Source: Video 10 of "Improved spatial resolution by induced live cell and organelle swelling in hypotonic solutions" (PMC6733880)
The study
The authors replace the culture medium of living mammalian cell lines with deionised water (a hypotonic solution), image cells and organelles by light microscopy, and test whether this helps to locate proteins and count organelles.

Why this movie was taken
It follows mitochondria in the same live cells before, during and after a short water exposure. Rows, top to bottom: COS-7, N2a, RPE-1 and U-2 OS cells, transiently expressing TOMM20-GFP (outer mitochondrial membrane) and mCherry-Mito (mitochondrial matrix). The right column is the merge (TOMM20-GFP green, mCherry-Mito red); the grey columns are unlabelled but, judging by the merge, are TOMM20-GFP (left) and mCherry-Mito (middle). Each frame is a maximum intensity projection of a confocal stack (z step 300 nm). The printed clock runs from 0 to 465 s over 32 frames, about 15 s apart. Culture medium at 0 s, deionised water from 15 s, culture medium again from 210 s. The bottom scale bar is labelled 10 µm; the other bars carry no number.

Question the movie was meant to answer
What happens to the shape, size and arrangement of mitochondria as the solution is changed, and does it differ between cell lines?

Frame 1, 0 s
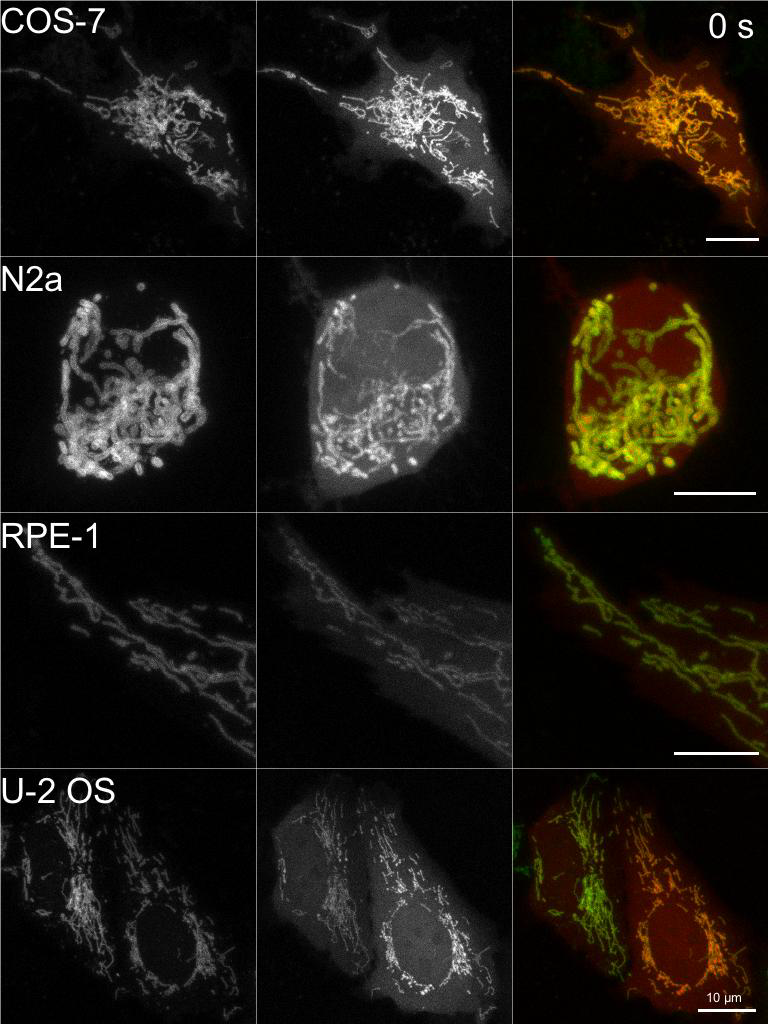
Each cell keeps its mitochondria as double-membraned tubules, shaped by fusion and fission and spread along microtubules. TOMM20-GFP marks the outer membrane and mCherry-Mito the matrix, which lies inside a folded inner membrane. In medium, the solutes of cytosol and matrix are roughly in osmotic balance with the outside. Deionised water will break that balance: water should enter the cytosol, dilute it, and then be drawn into the solute-rich matrix. Because the inner membrane has spare area in its cristae, the matrix can expand, and a tubule may round up or divide.

At 0 s the cells are still in medium and their mitochondria are mostly tubular, but each cell arranges them differently. The COS-7 cell packs a tangled central network and spaces a few slender mitochondria, one of them already compact, along a thin process. The N2a cell crowds thick, curved tubules to one side, and TOMM20 already outlines some as rims around a matrix core. RPE-1 tubules run along the cell's length, while the U-2 OS cells hold shorter tubules and rods, some encircling a nucleus. mCherry-Mito also faintly fills the cytosol and, in N2a and U-2 OS, the nuclear region, probably reporter not imported into mitochondria; this reveals the cell outline and can report how dilute the cell's contents are.

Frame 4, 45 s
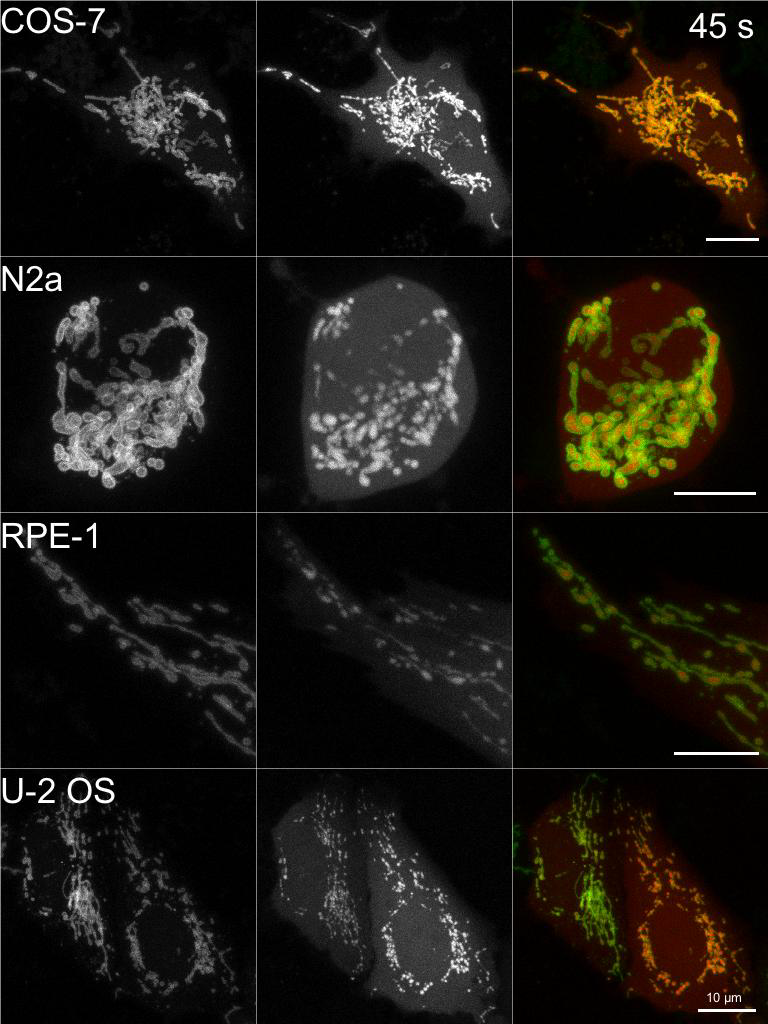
Water has reached the mitochondria, and within 30 s of the switch the matrix gathers into swollen beads while much of the outer membrane stays continuous. The change is small at first, then speeds up: at 15 s the tubules are nearly intact, by 30 s mCherry-Mito is breaking up in RPE-1 and U-2 OS, and by 45 s it sits in separate ovals in most cells. In N2a, whose picture is not renewed between 15 and 45 s, TOMM20 now draws clear rims around these ovals and still links many into chains. RPE-1 shows the same mismatch, with matrix swellings strung along long TOMM20 tubules.

This order argues against completed fission as the first step. Probably osmotic swelling raises membrane tension and makes tubules pearl; elsewhere, pearling is treated as a tension-driven shape instability, distinct from fission, that keeps the outline continuous (PMC13627768). The matrix may be truly divided, or joined by necks too thin to detect, since the inner membrane is unlabelled.

All four lines respond, but swelling is most obvious in N2a. COS-7 and the right-hand U-2 OS cell become beaded, whereas its neighbour keeps longer TOMM20 tubules, so cells of one line also differ. The N2a outline widens by about 7% in projected area and its diffuse nuclear mCherry-Mito falls by about a quarter, consistent with water entry diluting the cell, though bleaching could contribute.

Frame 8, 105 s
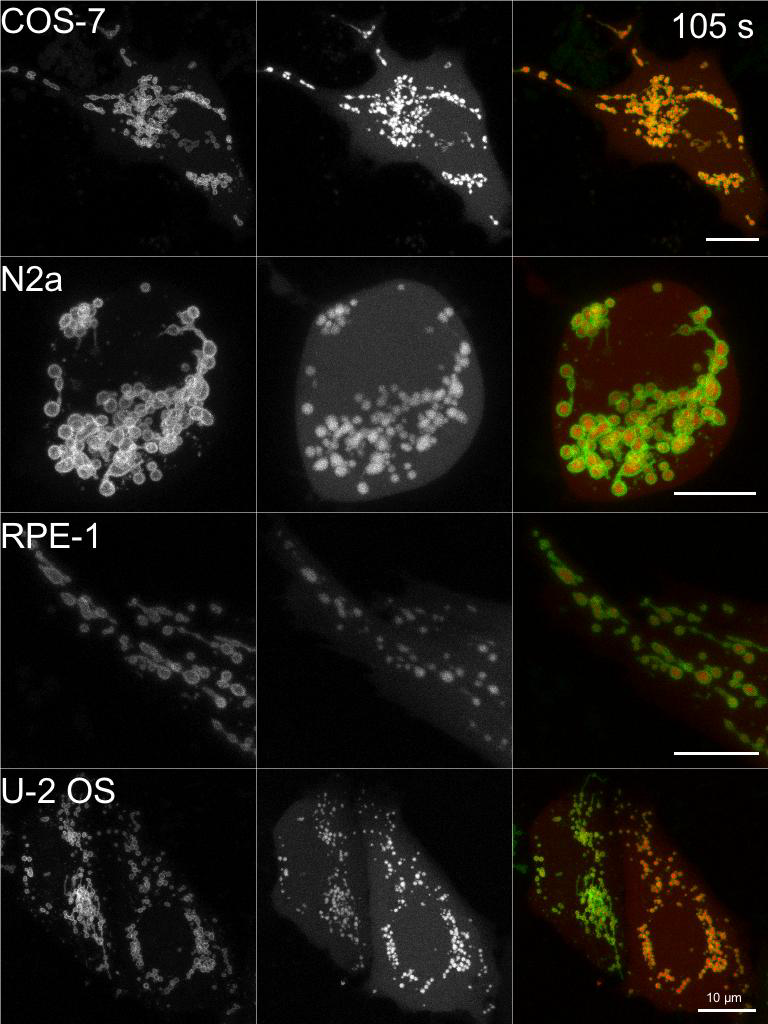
The outer membrane is now following the matrix, and mitochondria in all four lines turn from beaded tubules into strings and clusters of near-spherical vesicles. In RPE-1, many long TOMM20 tubules have beaded by 60 s and most are rings and teardrops with thin tails by 105 s; COS-7 rounds more gradually. N2a swells into the largest spheres, up to about 2 µm across if its scale bar is also 10 µm, each with an mCherry-Mito core, though its row refreshes only every 30 s, so its timing is coarser.

The outer membrane lacks cristae to unfold, so rounding is probably how it gains volume: a sphere holds more than a tubule of equal area. Fine TOMM20 stalks still join some N2a spheres, supporting pearling with thinning necks; elsewhere gaps may mean fission, perhaps Drp1-assisted, or necks too dim to see. Beads largely keep the old tubule paths, so cytoskeletal tethering probably persists.

The left-hand U-2 OS cell still retains some threads. In N2a, faint tubules across the mitochondria-poor region blur and disappear by 75 s, more likely because the thickening cell carries them out of the imaged volume than because they retract. Its surface is changing too: the fine projections around the cell are lost and a thin process beads into a swelling, as expected if plasma membrane folds are taken up by the growing cell.

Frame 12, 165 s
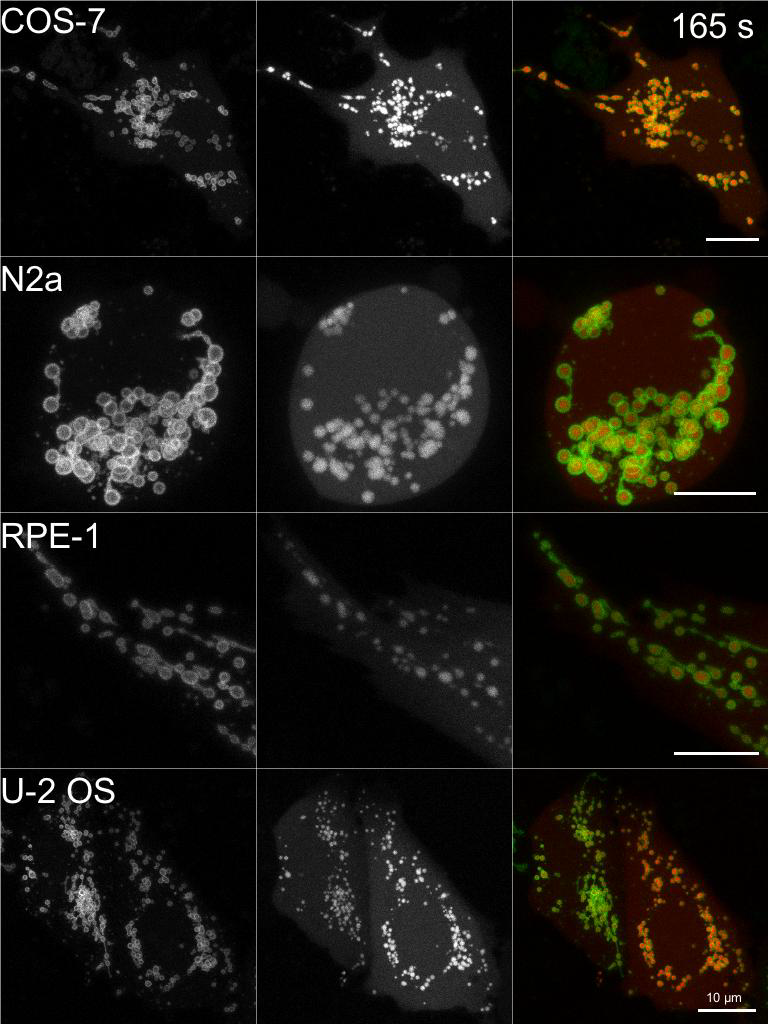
Swelling continues but has slowed: the mitochondria are completing their rounding instead of changing form abruptly. In COS-7, the peripheral chains open into clearly spaced spheres and one chain loses its middle beads from view, probably because the thickening cell lifts them out of the imaged volume; RPE-1 shows more closed TOMM20 rings. N2a changes most: its remaining ovals become rounder, larger spheres while the cell itself widens slightly and its diffuse mCherry-Mito keeps fading, so water is probably still entering both compartments. Round, faintly mCherry-positive bodies also appear beside the N2a cell, perhaps blebs or swollen pieces of its process.

One N2a site shows outer-membrane separation. A pair of spheres joined to a chain by a TOMM20 stalk at 105 s stands apart by 135 s, leaving a curled thread with little detectable mCherry-Mito. Tension may have thinned the neck until it broke; Drp1-driven scission or an undetectably thin link remains possible.

Threads persist in RPE-1 and the left-hand U-2 OS cell, so conversion is uneven. TOMM20 rims still enclose matrix cores, and the diffuse mCherry-Mito declines gradually and is not lost abruptly, which argues against widespread rupture of mitochondria or plasma membrane, though small pores would be invisible.

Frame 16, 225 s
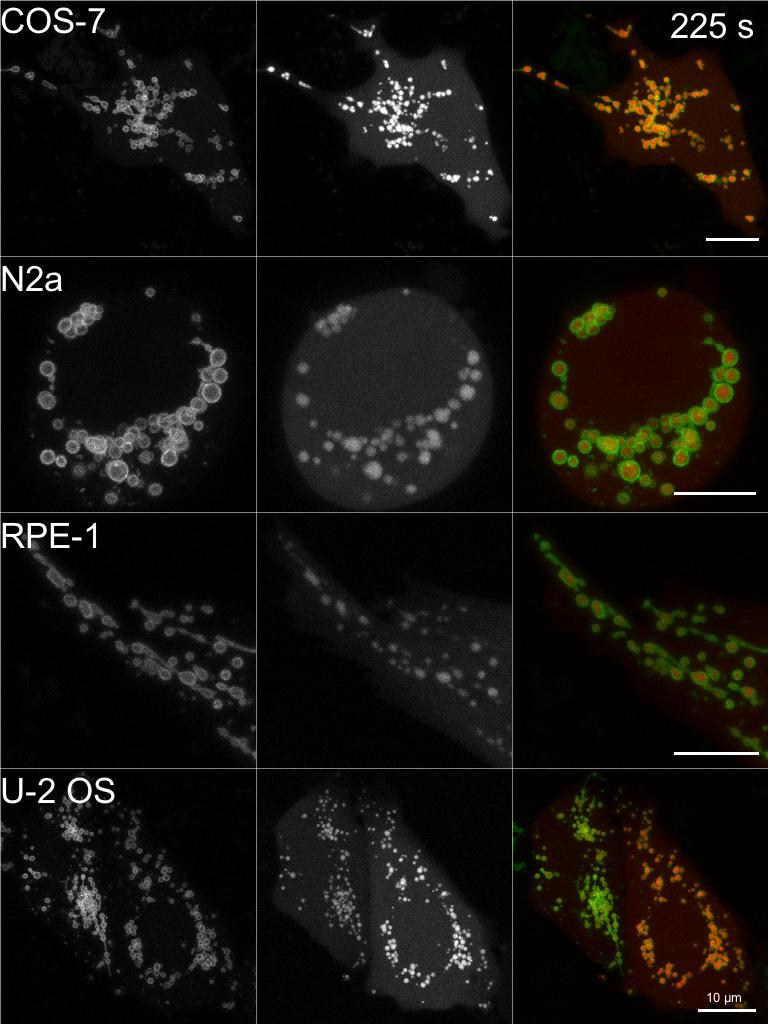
Swelling stays close to a plateau, and the mitochondria show no detectable recovery at 225 s although the medium is listed as returning at 210 s. RPE-1 and U-2 OS keep the same rings, teardrops and matrix cores, and the TOMM20-GFP-channel background outside the COS-7, N2a and U-2 OS cells has not risen, so little medium may yet have reached the imaged cells; a lag while solutes reach the cell and draw water out through plasma membrane, cytosol and matrix is the alternative. In COS-7, one peripheral chain compacts by 195 s, too early to credit the medium.

The cells are now at their most dilute. Diffuse mCherry-Mito in the U-2 OS nucleus has fallen by about 40% since 0 s, and by nearly half in N2a by 195 s; bleaching may contribute, but spreading into a larger volume is the simpler reading. N2a holds the largest spheres, some above 2 µm across, against about 1 µm for clear rings elsewhere, assuming equal scale bars.

Many N2a spheres vanish from its crowded side at 225 s, while background and diffuse signal dim together. An incomplete stack at the medium change best fits this, leaving those mitochondria unimaged; a moved cell or focal plane is also possible. Mass fusion or destruction is unlikely, since the remaining spheres have not grown to match and keep their rims and cores.

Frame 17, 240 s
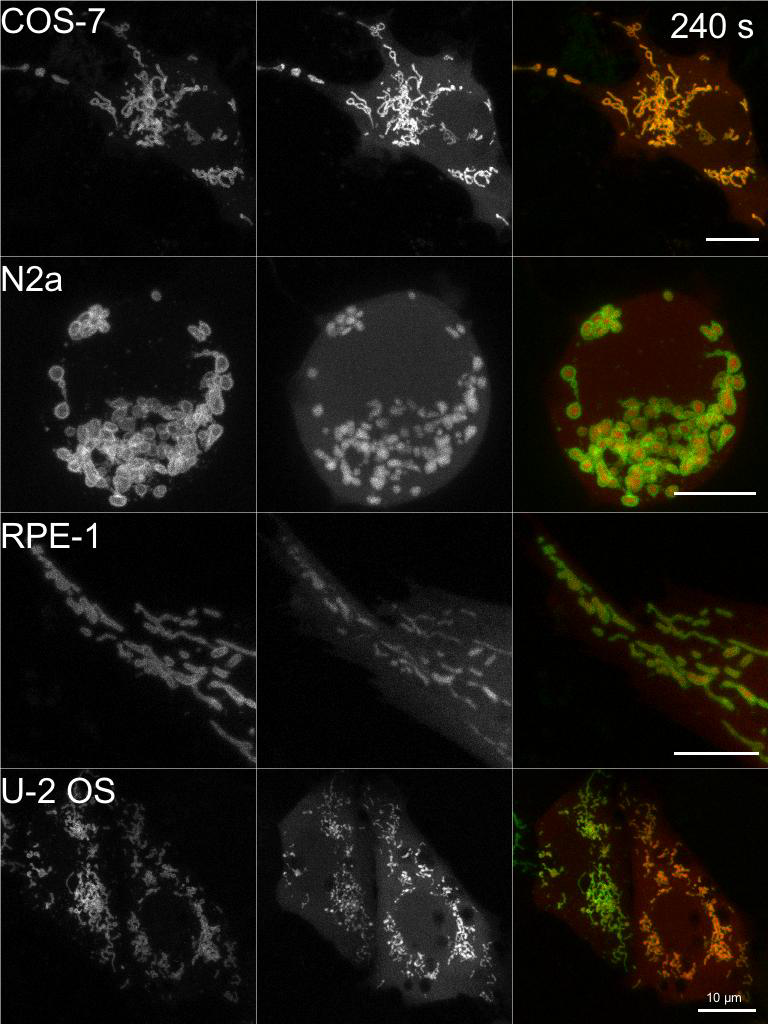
The returning medium now reverses the swelling abruptly: water leaves the cytosol and matrix, and mitochondria in all four lines change shape within about 15 s. COS-7 beads give way to slender tubules and loops with continuous mCherry-Mito, RPE-1 rings to rods and tubules, and U-2 OS beads to short, curled threads. So many simultaneous fusions seem unlikely. Some isolated RPE-1 rings each turn into a separate rod, so a single sphere can elongate as it loses volume and keeps its membrane; elsewhere matrix may also respread through surviving thin necks. Earlier gaps therefore need not mark fission that is now undone.

N2a lags in shape: its spheres deflate into dented ovals with TOMM20 rims around mCherry-Mito cores, while the cell narrows and becomes slightly angular. Its crowded side is visible again with the same kind of bodies, as expected if they had only been missed at 225 s. Diffuse mCherry-Mito in the N2a and U-2 OS nuclei is still near its lowest, so mitochondria respond before the nuclei reconcentrate. Some compact bodies persist in the COS-7 process.

In U-2 OS, round voids appear in the diffuse mCherry-Mito. They may be vacuole-like dilations: in other cells, re-adding isotonic medium makes dilations about 2 µm wide at the underside, inflated by expelled water trapped against the substrate (PMC4490354). No membrane marker tests this here.

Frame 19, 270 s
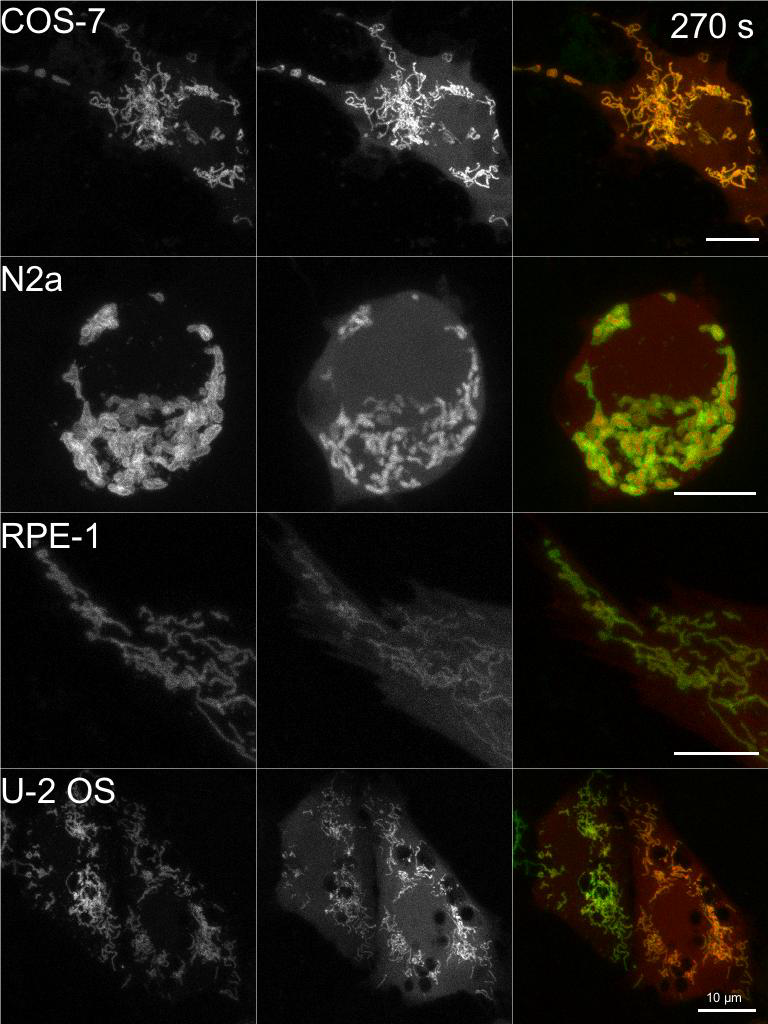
Water is still leaving, and shrinkage has now reached the N2a mitochondria: their dented spheres collapse into crumpled, elongated bodies, and the cell narrows and turns angular. mCherry-Mito, in separate cores at 240 s, now forms curved rods, some apparently spanning former neighbours; matrix respreading through necks, elongation of single spheres, crowding or fusion could look similar. On the flank opposite the curled thread, a stalk-linked sphere pair deflates into a pointed sac and thread leading to the main mass, with only a small, faint mCherry-Mito body. The N2a nucleus also regains its diffuse mCherry-Mito more slowly than the U-2 OS nucleus, so its delay is probably real, perhaps because a thick, rounded cell has little surface for its volume.

RPE-1 rods thin into long, wavy tubules by 255 s and look more kinked by 270 s, probably because cell and matrix shrank faster than membrane could be removed. COS-7 tubules also become finer, although compact bodies persist in its process.

In U-2 OS, the voids enlarge and multiply, now in both cells. One is encircled by mitochondria, supporting real cytosol-excluding compartments, probably vacuole-like dilations; a similar dim region appears at the N2a edge. Diffuse mCherry-Mito brightens in all four cell lines, consistent with a concentrating cytosol, and in RPE-1 it already exceeds its starting level.

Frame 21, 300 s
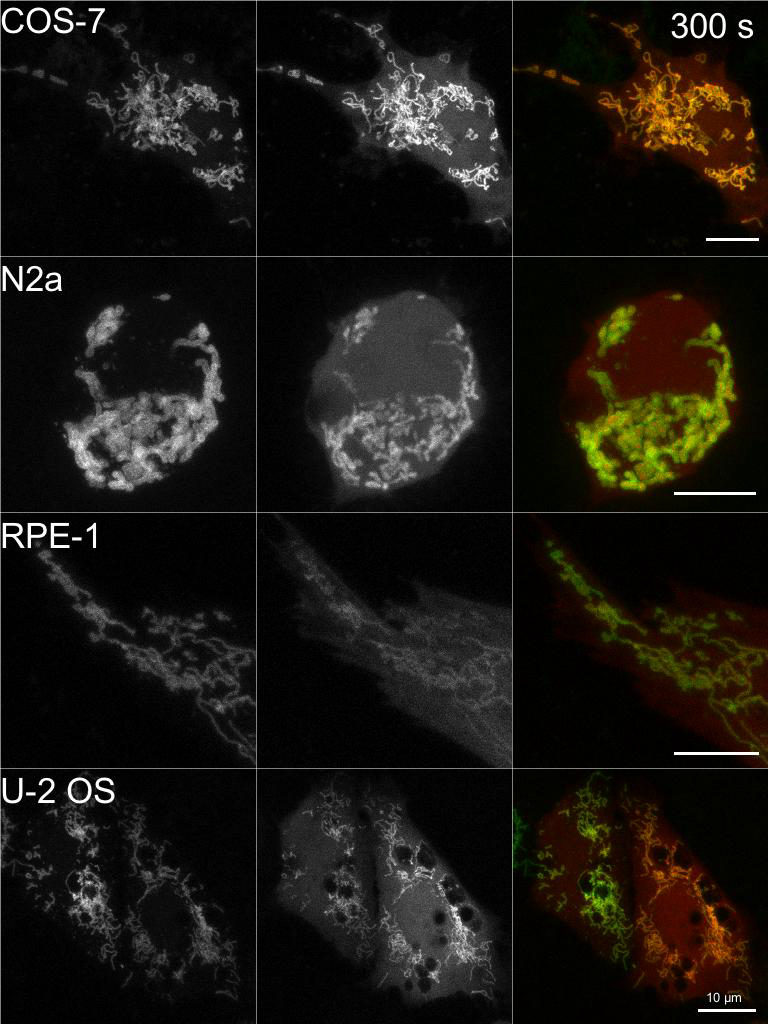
Most of the fast recovery is over in COS-7, RPE-1 and U-2 OS, whose tubules only shift and curl slightly, whereas N2a mitochondria are still losing water. By 300 s the crumpled N2a sacs have drawn down to thick, closely packed tubules: many clear TOMM20 rims give way to more filled profiles, and mCherry-Mito narrows into finer, wavy strands. Outer membrane and matrix are therefore compacting together as the cell narrows a little more and its diffuse mCherry-Mito keeps reconcentrating.

The N2a sac on one flank now holds a thin mCherry-Mito strand, so it kept some matrix. On the other flank the curled TOMM20 thread, now a tubule, meets the sphere pair that had stood apart since 135 s; fusion, a surviving neck or simple approach could explain this, so that separation may not have been complete.

The U-2 OS voids persist and enlarge modestly, most clearly in the left-hand cell, with mitochondria curved around them; the largest are a little over 2 µm across. The dark, rounded region beside the N2a sac remains, so these probable vacuole-like dilations may not be unique to U-2 OS. Some compact bodies still remain in the COS-7 process.

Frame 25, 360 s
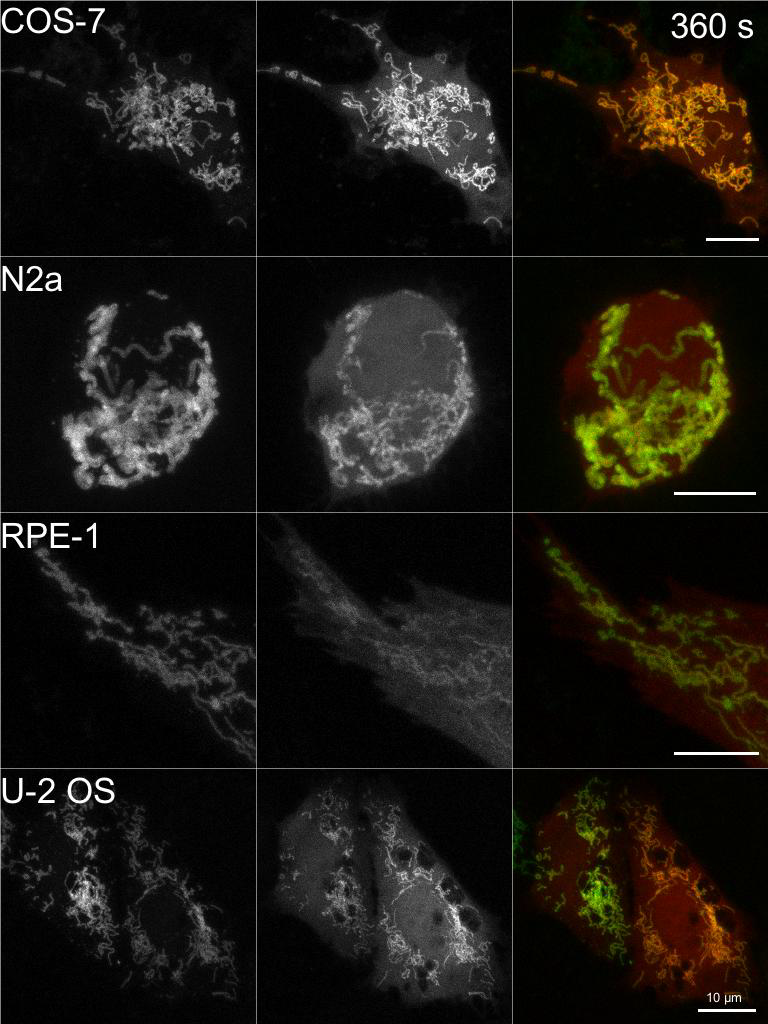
The mitochondria have now largely settled into tubules, and the cells are reorganising more than shrinking. Only in N2a are they still clearly slimming: TOMM20 bodies become longer tubules, and mCherry-Mito draws out into a finer, more continuous network. By 330 s a long, wavy tubule spans the mitochondria-poor, probably nuclear, region, with mCherry-Mito clear only near one flank. Its near end was visible at 300 s and the rest appears within one update, with more faint tubules joining it by 360 s, so they more likely entered the imaged volume as the cell thinned than grew. This makes loss from that volume the likelier reading of the faint tubules that disappeared by 75 s. The opposite flank also becomes a nearly continuous chain, through fusion, approach or the same shift. Fine projections again surround the N2a cell, as before the water, so surplus plasma membrane is probably being folded back.

In U-2 OS, the voids are past their peak and resolving; their summed dark area falls by more than half between 300 and 360 s. In the left-hand cell they shrink, and the encircling mitochondria close in as a tangle; in the right-hand cell some fade while a few remain large. Elsewhere such dilations are resorbed within about 3 min (PMC4490354), a similar pace. COS-7 and RPE-1 tubules change little, and compact bodies persist in the COS-7 process, so recovery remains uneven within one cell.

